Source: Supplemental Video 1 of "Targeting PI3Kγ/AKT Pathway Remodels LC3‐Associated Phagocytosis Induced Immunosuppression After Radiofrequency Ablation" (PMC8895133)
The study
The authors model incomplete heat ablation of mouse hepatoma (Hepa1-6) tumours and test how macrophages respond to heat-treated tumour cells.

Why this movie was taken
It is one of a pair of high-content microscopy recordings of macrophages cultured with Hepa1-6 cells, either heat-treated (60 °C; the paper's heat model is 10 min) or kept at 37 °C. Which condition this file shows is unsure: the text mentions the 37 °C cells first, the figure legend the 60 °C cells. The macrophages are probably mouse bone marrow-derived, as in the neighbouring experiments. The text describes macrophages as irregular cells with little or no green, and tumour cells as circular cells with bright green GFP; the legend instead says the tumour cells were stained with the membrane dye wheat germ agglutinin, so the source of the green is unsure. Single panel, dim green over a faint grey cell image. The text mentions a 3 h period; frame interval and scale are not given, and no clock or scale bar is visible in the two frames seen.

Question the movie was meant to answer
Do the macrophages take up the tumour cells during the recording, and if so, when and which ones?

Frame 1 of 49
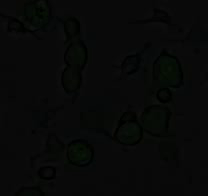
Macrophages are sharing a dish with Hepa1-6 hepatoma cells, and the experiment asks whether they will eat them. Macrophages normally probe a target with actin-driven protrusions and read its surface, where exposed phosphatidylserine or calreticulin invites uptake and CD47 restrains it (PMC9947010). They then wrap a membrane cup around the target and seal it into a phagosome for digestion. Heating at 60 °C denatures proteins and damages membranes, so it could shift that balance towards uptake; 37 °C cells should keep more of their restraint. I can't tell which condition this is.

At the start, the rounded, labelled cells, presumably the tumour cells, are mostly distinct bodies with sharp outlines. The picture is too dark and too coarsely compressed to show where in the cell the label sits, so it does not yet separate cytosolic GFP from a surface dye. Thin, irregular, nearly unlabelled cells with fine processes lie between them and are probably the macrophages. A chain of three weakly labelled cells is harder to assign. The most informative contact is a small dark cell body capping a labelled round cell near the centre, with a process reaching its other side. This could be early engagement or simple adjacency; no uptake can be claimed yet.

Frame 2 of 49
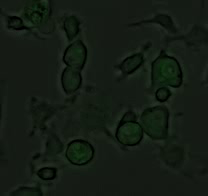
The cells barely change over this single interval; most of what looks new is detail emerging as the picture brightens from a dark start. The nearly unlabelled cell beside the large labelled cell lengthens slightly, but the short processes at both of its ends were already there. Such standing protrusions fit a macrophage surveying its surroundings rather than starting a response to one target. Very thin, spread cells are now easier to see for the same reason, and the overall rise in signal is not evidence of label gain or transfer.

The small dark cell still caps its round labelled partner, whose outline stays smooth and complete, so this is persistent contact without visible engulfment. The process I described on the far side now looks less clearly connected to it. The mottled labelled cell at the upper edge contains dark, vacuole-like spaces, which could reflect tumour-cell injury or earlier uptake by a macrophage; its origin is unclear.

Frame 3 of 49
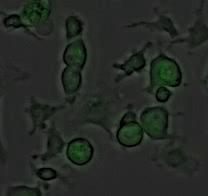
The nearly unlabelled cell beside the large labelled cell keeps remodelling. Its smooth, elongated body is now notched, with stubby lobes at the end facing away from that neighbour and the bulk of the cell gathered at the near end. Probably its cortex is contracting unevenly while actin pushes out short protrusions. A clear gap remains, so this is probing or repositioning, not engulfment. The top cell of the chain has also become blunter, with a rougher edge, suggesting that it is motile.

A very broad, thin cell between the chain and the capped tumour cell is now resolved, partly because the picture is clearer. Its curved margin runs towards the capped cell, so the far-side process I described earlier probably belongs to this spread cell rather than to the small dark one.

The small cell still caps its labelled partner without visibly advancing around it. Both isolated and capped round cells keep intact outlines and diffuse label, with no convincing uptake.

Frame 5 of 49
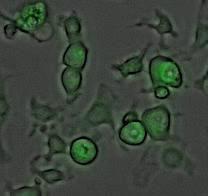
The macrophage-like cells keep exchanging protrusions, and still none closes around a tumour cell. The broad, thin cell draws its sheet into a tent shape, its margin arched between tapering corners, as expected when contractile cortex pulls against a few remaining adhesions. The notched cell absorbs its lobes and becomes a smoother spindle, so those lobes were transient probes.

The capping cell briefly extends a short process away from its labelled partner, then that process thins while the cap stays confined to one side. This weakens the case for engulfment there. The partner flattens slightly but stays intact.

A better contact to follow is at the mottled cell: its dark neighbour's arm now runs along its base and under a pale, thin-walled balloon. The balloon could be a membrane bleb from injury, and the arm may be probing it; overlap is also possible. Brighter signal inside the weakly labelled cells accompanies a general brightening, so it does not demonstrate uptake.

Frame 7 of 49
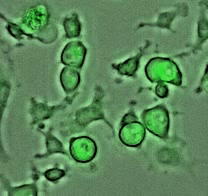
The macrophage-like cells are now redistributing their protrusions, some towards labelled cells, but none encloses one. Beside the isolated round cell, a small triangular cell stretches a corner to its edge, and a thin arm from a cell farther out reaches towards the large labelled cell. These are probably actin-driven probes. The broad, thin cell moves its body away from the capped pair and leaves a tapering tail, as expected when a rear adhesion releases slowly.

The large labelled cell changes from a tall oval to a dome with a flattened base and one pointed corner, so it can still remodel and may be motile. The small round body beneath it sits at a narrow junction, which could be contact or budding; I can't call it uptake.

The capping cell tapers away from its partner, which rounds up again with a complete outline, further weakening engulfment there. At the mottled cell, the neighbour's body elongates along its arm while the balloon persists. The label and background brighten together, so this shows no transfer.

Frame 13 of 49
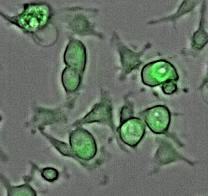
Two macrophage-like cells now commit to labelled targets, though neither shows a completed phagosome. At the mottled cell, the dark neighbour pulls its body along its arm and onto the target by about frame 9, and by 13 its outline is no longer separable, with its tail trailing behind. The target and its balloon jerk sideways by about a quarter of a cell width and back between frames 9 and 11, so the neighbour is probably pulling on it. Crawling over and wrapping look alike here, and the mottling predates this contact. The balloon, which holds almost no label, widens by about a fifth. That fits fluid entering behind a weakened membrane; swelling and blebbing of this kind mark oncotic death (PMC3513597).

At the isolated round cell, the small triangular cell lengthens along one side and a thin sheet emerges beneath and beyond the target. It could be the macrophage's lamella or the target's own. The broad cell also touches the top, and the target becomes oval, perhaps under traction.

The chain's top cell spreads thin, so it is probably a macrophage. In the large labelled cell, label is concentrated away from a pale lobe. The small body slides along that cell's edge, arguing against budding from a fixed neck. The capped cell still isn't enclosed.

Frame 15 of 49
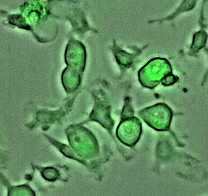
The strongest candidate for uptake now weakens, because the dark neighbour of the mottled cell reappears as a separate body beside it, with an arm along the balloon's base. It was therefore probably crawling over or pulling on the target at frame 13, not sealing it into a phagosome. The mottled cell shifts away and loses its smooth outline but keeps its bright, granular label, suggesting continuing damage or a change in height.

At the formerly isolated round cell, the rim softens and a corner draws out towards the broad cell as that cell retracts its opposite tail. The target may be flattening, or a macrophage sheet may be covering it; a dark inclusion inside it could be a vacuole or nucleolus.

The small body on the large labelled cell moves higher along its flank and becomes pointed, so it may be an attached cell, while the label-poor lobe persists on the side away from it. The capped partner remains intact. The field-wide brightening cannot show label transfer.

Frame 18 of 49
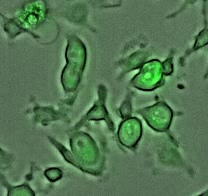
Two labelled cells are now more closely engaged, though neither is clearly engulfed. At the formerly isolated round cell, the slender cell's ragged sheet consolidates into a smooth border beneath the target and up its far side. This probably reflects actin-driven spreading and could be an early cup, but the target's upper outline remains separate. The broad cell gathers into a tripod with an arched edge, and the target's drawn-out corner rounds up, consistent with relaxed traction.

At the large labelled cell, the small body climbs the flank and puts out a process, supporting a motile cell. By frame 17 the nearly unlabelled neighbour has crawled against the opposite side. The large cell narrows and extends a point. Its pale lobe is still there; a bright body inside a dimmer cell could mean earlier uptake, but uneven tumour-cell thickness fits too.

The mottled cell's neighbour flattens away, leaving its arm across the balloon, further weakening uptake there. The balloon keeps swelling, which supports injury of the mottled cell itself. The capped partner stays intact.

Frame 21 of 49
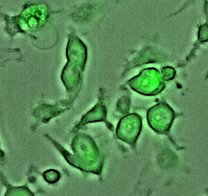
Several contacts are loosening rather than maturing into phagosomes. The capping cell thins by frame 20 and draws back until only a narrow gap or a corner contact is left, while its labelled partner remains intact; the contact has slackened without uptake. The tripod cell retracts its upper arm into a wedge-shaped body, while the labelled cell beside the capped one withdraws its pointed extension, leaving thin processes. Adhesion release and cortical contraction would explain both retractions.

At the large labelled cell, the upper neighbour peels back, opening a gap, and spreads a sheet past the target. The small flank cell draws in its process and rounds up. The pale lobe narrows to a rim, fitting uneven cell thickness, though earlier uptake isn't excluded.

The slender cell and its target now share a pointed base, with the target's upper outline still visible. The sheet I called a possible cup could instead be the target's own lamella. The mottled cell's neighbour gathers against it again, but the balloon persists and no enclosure is visible.

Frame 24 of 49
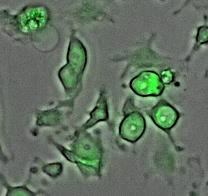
The labelled cells are reshaping while macrophage contacts stay loose, and still nothing is enclosed. The slender cell's target spreads: its outline fades, its nucleus and nucleolus stay visible, and a thin skirt extends below a bright line that is probably a fold or cell overlap. Such spreading fits a living, adherent cell and strengthens the idea that the earlier "cup" was its own lamella.

The large labelled cell instead retracts its point and rounds up, and a dark spot, perhaps a vacuole, appears on the side facing the small flank cell. That small cell keeps its size but becomes rough, granular and bright. It brightens in transmitted light as well as in the label signal, so much of the change is refraction by denser contents, as in a condensing, dying cell. Nibbling of labelled material from its neighbour (trogocytosis) is not excluded but is less needed.

The capping cell presses a wedge against its intact partner again. The mottled cell's neighbour thins out, leaving the balloon largely uncovered.

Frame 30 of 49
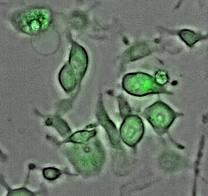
The mottled cell again becomes the strongest candidate for uptake: over frames 27 to 30 its dark neighbour draws in and is no longer separable, and the granular label sits off-centre inside one larger, smooth outline. This could be a macrophage spread around damaged tumour material, but close overlap looks the same, and a similar merger at frame 13 came apart. The balloon stays outside and is still slowly widening.

The slender cell slides across its target and gathers into a spindle at the upper edge, taking the bright line with it. The spindle shows about twice the label of the flat target around it. Two overlapping layers would add up this way, but label inside the slender cell would look the same while it still lies on the target. The target, now flat with its nucleolus visible, was crawled over rather than cupped. The tripod cell pulls free by frame 28 and stretches alongside the intact capped partner; its lower arm stays behind as a short dark strand on the slender cell and shrinks by 30.

The large labelled cell loses its dark spot, extends and withdraws one point, then pushes another beneath the small granular body. This adhesive remodelling suggests a living cell, with the granular body still outside it.

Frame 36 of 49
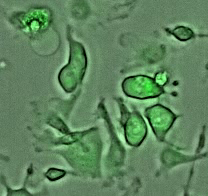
The mottled cell's merger lasts longer this time, but it does not mature into clear uptake. The smooth envelope draws in from frame 31, leaving a dark lobe beside the granular label. The dark neighbour is probably contracting while still attached or overlapping. The label is still bright and granular around one round body, with no sign of digestion. The balloon is now about 1.4 times its width at frame 5, so slow swelling of an injured cell explains the scene better than feeding.

The slender cell loses its bright interior by frame 36 as it slides to the edge of the flat target, so most of that label belonged to the overlap and was not carried away. The cell below the chain moves towards it with a small dark bead at its margin; the bead could be an attached particle or a vacuole.

The capping cell rounds up at frame 32, then lengthens and slides along its partner's flank. It is moving over the surface rather than advancing as a cup. The tripod cell shifts its body to the lower end and trails a long, thin tail, as a polarised migrating cell would.

The large labelled cell withdraws its point by about frame 34, leaving a dark bead outside, probably a retraction remnant; the granular body remains on its flank. The diamond-shaped labelled cell loses its process towards the capped cell but keeps its opposite spike and basal stalk. These cells still behave as living and adherent.

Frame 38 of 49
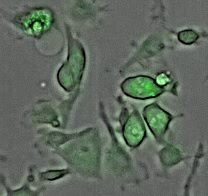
The macrophage-like cells are redistributing their adhesions and still close no phagosome. Above the large labelled cell, the faint cell gathers into a spindle with a long tail, while two slender cells beside the broad spread cell flatten. The lower of these is the cell that crawled over the spread target; now beside it, it is no more strongly labelled than before the contact, so it took away no detectable label. The upper one carries a small, clear-centred ring at its edge, possibly a vacuole or an attached particle, with no label above its surroundings. Below the diamond-shaped cell, another withdraws its thick arm into a compact body, probably by actomyosin contraction.

The dark neighbour of the mottled cell spreads from a side lobe into a tapered envelope around the granular label. This could be renewed wrapping, but the earlier reversals favour overlap, and the label and balloon persist.

At the large labelled cell's tip, the two dark beads give way to a small fan joined by a fine stalk, so the "retraction remnant" was more likely an adhesive process. The granular body stays bright as the background dims and gains small knobs on its outer side, favouring a dying, blebbing cell over trogocytosis. The capping cell shortens, leaving its partner intact.

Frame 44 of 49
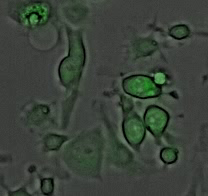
Several macrophage-like cells now give up their adhesions and compact, and no tumour cell is engulfed. Below the diamond-shaped cell, the compact cell rounds into a small sphere by about frame 41, and a spindle near the broad spread cell shortens into a stub. Cortical contraction after adhesion release would explain both. The faint cell above the large labelled cell throws out a thin lobe at frame 39, then withdraws it over the next few frames, as in a failed probe. The cell below the chain rounds up and carries its small ring with it, inside its outline by frames 42 to 44. A macropinosome, a vacuole or a small swallowed particle would all fit; the ring is not clearly labelled, so it is not evidence that tumour material was eaten.

The capping cell bunches and ruffles against its partner's flank at frame 40, then spreads over its tip towards the large labelled cell. It covers only that end, and the partner's outline remains intact.

The granular body loses its knobs and texture, becoming a smooth, evenly bright sphere still outside its neighbour. This fits blebbing followed by swelling in a dying cell, though a focus change could contribute. The mottled cell keeps its granular label and balloon; the field-wide dimming cannot show digestion.

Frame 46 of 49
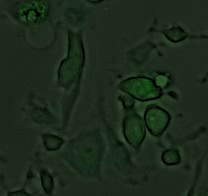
Macrophage-like cells begin to re-extend after the recent wave of compaction, and still enclose no tumour cell. The stub near the broad spread cell lengthens back into a spindle, and the oval cell attached to a long tail draws out points at both ends, so their compaction was probably reversible shape cycling. The faint cell above the large labelled cell stretches and then thins, leaving dark beads along its margin.

By frame 46 the capping cell narrows into a forked shape whose hollow faces the large labelled cell. It resembles a cup but holds no target, and its partner remains intact. The large labelled cell draws one blunt end into a point, while the diamond-shaped cell withdraws its basal stalk and rounds up; both still seem adherent and contractile.

The bright sphere shows a dark crease at frame 45 and is smooth again at 46, so focus or overlap may explain the smoothness I attributed to swelling. The mottled cell keeps its label and balloon. The field-wide dimming says nothing about digestion.

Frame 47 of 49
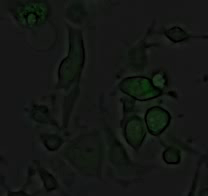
The macrophage-like cells show no new engagement, and again none closes around a tumour cell. The capping cell loses its forked shape in this one frame and appears as a thin patch with a dark edge along its partner's flank. The apparent cup was therefore a passing shape, and the partner's rounded end now shows a clear border of its own. Above the large labelled cell, the beads at the faint cell's margin look joined into a fine process towards the oval, tailed cell. They may belong to one thin protrusion, but the loss of detail in this dark frame could also run them together.

The bright sphere looks uneven along its outer side, where small dark knobs have lain for several frames. Continued blebbing of a dying cell fits, but so does overlap with a dark neighbour, and one dim frame cannot settle whether it had swollen. It still sits outside the large labelled cell. The diamond-shaped cell rounds further, with its outline intact. The mottled cell keeps its granular label and balloon. The whole picture is fading towards black, so its dimming cannot indicate digestion.

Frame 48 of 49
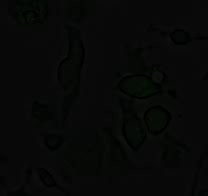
The cells show no readable change here, because the picture has faded almost to black and compression has removed fine detail. The last clear state still holds: macrophage-like cells lie against labelled cells, and no phagosome is seen closing around a tumour cell. The cell farthest below the chain remains a spindle, now with a thin process visible at one end, which fits re-extension after its earlier compaction.

The small sphere below the diamond-shaped cell appears only as broken edges, but it was a complete sphere one frame earlier, so this is loss of picture rather than evidence of respreading. The capped partner's end towards the capping cell can't be traced reliably either. The large labelled cell and the diamond-shaped cell keep complete outlines, and the bright body stays outside its neighbour. The mottled cell's round inclusion persists, but its balloon can't be followed. Loss of label detail says nothing about digestion.

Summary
Macrophages probe targets with actin-driven protrusions and engulf them only if surface signals favour uptake and a membrane cup closes. Here the macrophage-like cells repeatedly probe, crawl over and leave labelled, presumed Hepa1-6 cells. A small cell caps one labelled cell from frame 1, thins and slackens around frame 20, presses back by 24 and slides along it at 32–36, while its partner stays intact. The mottled cell's dark neighbour climbs onto it at frames 9–13, separates by 15 and overlaps it again from about 27–30 without a clear outcome. Meanwhile that cell's nearly label-free balloon widens about 1.5-fold, as a fluid-filled bleb on an injured cell would.

The labelled cells are active too. An isolated round cell spreads flat between about frames 13 and 38, and the large labelled cell repeatedly extends and withdraws points. Several macrophage-like cells compact around frames 39–44, and some re-extend by 46–48. Most labelled cells therefore look alive and adherent. In the companion movie most labelled cells stay round and do not spread. This movie therefore fits the 37 °C condition better, but that is an inference. Real time is unknown, although the text mentions 3 h. The brightening at the start and the darkening at the end are fades of the video.

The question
The movie answers this partly. I saw no convincing, completed uptake of a tumour cell. The capped cell keeps its outline through repeated contact (frames 1–47), and the bright body on the large labelled cell stays outside it (21–48). The spreading cell was crawled over, not cupped (18–30). The slender cell that crossed it looked twice as bright while on top, but by frame 38, beside the target, was no more labelled than before, so it took away no detectable label. By contrast, in the companion movie an irregular cell beside a round target becomes compact and brightly labelled, then re-extends with label inside. That is a plausible uptake or nibbling event, and nothing comparable is seen here.

The mottled cell is the unresolved case. It already holds granular label and dark spaces at frame 1. The growing balloon favours an injured cell, but a macrophage that fed before recording is not excluded. Its later envelope (30–38) could be wrapping or overlap. A small ring carried by the cell below the chain (about 38–44) could be a vacuole or a swallowed particle, but it is not clearly labelled. Without a macrophage marker or depth information, small-scale uptake can't be excluded.

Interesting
1. A labelled cell changes from a sphere at frame 7 to a broad, flat cell with a visible nucleolus at 38, and its label per area falls by about half. I am fairly sure it spread. Thinning could make a tumour cell resemble a macrophage, so shape and brightness are unsafe identifiers. A macrophage-specific reporter or F4/80 staining would test this.

2. The small body on the large labelled cell is smooth at frame 21, then bright and knobbly at 38. It brightens in transmitted light as well as in label, so it is probably condensing and blebbing as it dies, yet it is not visibly cleared. Moderate confidence; trogocytosis is less likely. Annexin V, a caspase reporter and membrane-impermeant DNA dye would help, with separate labels for each cell type.

3. Two chain cells become tightly aligned by frame 21, and by 38 one appears nested along its elongated partner. The alignment is clear but its meaning is not: adhesion, crawling, early cell-in-cell entry or fusion. Confocal stacks with membrane and nuclear labels, plus cadherin blockade, could separate these.

